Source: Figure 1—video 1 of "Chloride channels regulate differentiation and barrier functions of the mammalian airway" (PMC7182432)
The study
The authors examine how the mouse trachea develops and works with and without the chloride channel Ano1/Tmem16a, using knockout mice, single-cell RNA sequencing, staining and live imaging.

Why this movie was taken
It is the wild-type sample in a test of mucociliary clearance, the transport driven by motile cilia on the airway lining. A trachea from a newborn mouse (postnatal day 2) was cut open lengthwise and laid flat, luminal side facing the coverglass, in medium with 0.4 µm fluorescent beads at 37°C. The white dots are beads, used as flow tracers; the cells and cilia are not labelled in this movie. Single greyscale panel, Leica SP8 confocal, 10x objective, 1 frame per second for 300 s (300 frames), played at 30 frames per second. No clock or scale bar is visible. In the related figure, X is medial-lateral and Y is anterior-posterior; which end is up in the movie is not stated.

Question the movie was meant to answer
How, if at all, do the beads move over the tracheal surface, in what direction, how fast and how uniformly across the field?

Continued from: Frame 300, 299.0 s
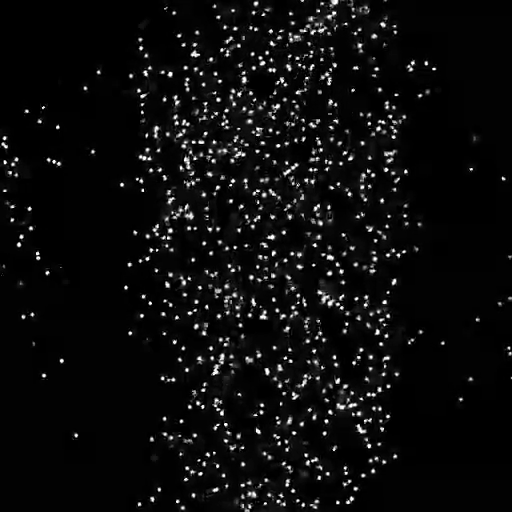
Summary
Airway clearance depends on multiciliated cells whose cilia beat in a shared, planar-polarised direction, within fluid kept at a workable depth by ion transport and beneath mucus. Here beads report the net result in a newborn wild-type trachea; cilia, mucus and chloride transport are unseen.

From the first half-minute, beads over the central strip moved with one heading along its long axis and kept it for 299 s; over 90% of moving beads shared it. Speed was strongly graded. In the half toward that heading, an off-centre stream carried beads about 14% of the strip's width per half-minute (fastest 17-20%), and beads from the slower side fed obliquely into it. Mid-length and trailing-half centres moved 3-4%. The flow then narrowed. The median speed on the strip halved, the margin beside the stream fell from about 5% to under 1% per half-minute by 210-239 s, and mid-length beads fell to 1-2%, while the fastest stream beads kept their pace. Bead turnover every 30 s coincided with image refreshes and was not ciliary surging. Sustained, spatially restricted ciliary drive is the likeliest cause, but convection and tissue movement remain possible.

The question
Largely answered for beads in the focal plane. They move slowly, with one heading, in a converging and non-uniform flow. The first half-minute shows this best, and the last shows the narrowed stream. If the strip is roughly half a millimetre wide (my guess, as there is no scale bar), the stream runs at about 2-3 µm/s with peaks near 4, and the median bead at 0.2-0.4 µm/s. Another assay of wild-type mouse trachea reports about 47 µm/s (PMC8008965). No hidden fast population was found: at each image refresh examined, all but about 2-8% of beads had a close partner one second earlier.

In the knockout movie of the same test, beads also share a heading but lack such a fast stream: the fastest 1% move at about 0.5-0.7 pixels per second, against 1.3-1.6 here (scale assumed equal). That is one sample each. The movie does not show whether the heading is toward the larynx, because the ends are unlabelled, and it lacks a no-beating control, so ciliary drive is inferred.

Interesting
1. Transport is concentrated in one off-centre stream that draws in fluid from the side. Cilia density or alignment may differ regionally at this age, or mucus may hold other regions back. The pattern is secure; its cause is a guess. Test: stain the same tissue for cilia, basal-foot polarity and mucins, and map them against the flow.

2. The flow shrinks over five minutes, with the margin beside the stream nearly stopping. Beads sticking to mucus or cells, failing cilia, or decaying convection after mounting could explain it. The slowing is secure for tracked beads. Test: add fresh beads late, and image beat frequency and a sample with stopped cilia.

3. In both flanks, a few beads beside the leading half creep opposite to the main heading by about 4-5% of the strip's width in 299 s, fastest early, and some farther back drift outward. Being two-sided and fading, this is probably tissue relaxing or a weak return flow. Test: track labelled cell membranes alongside beads.

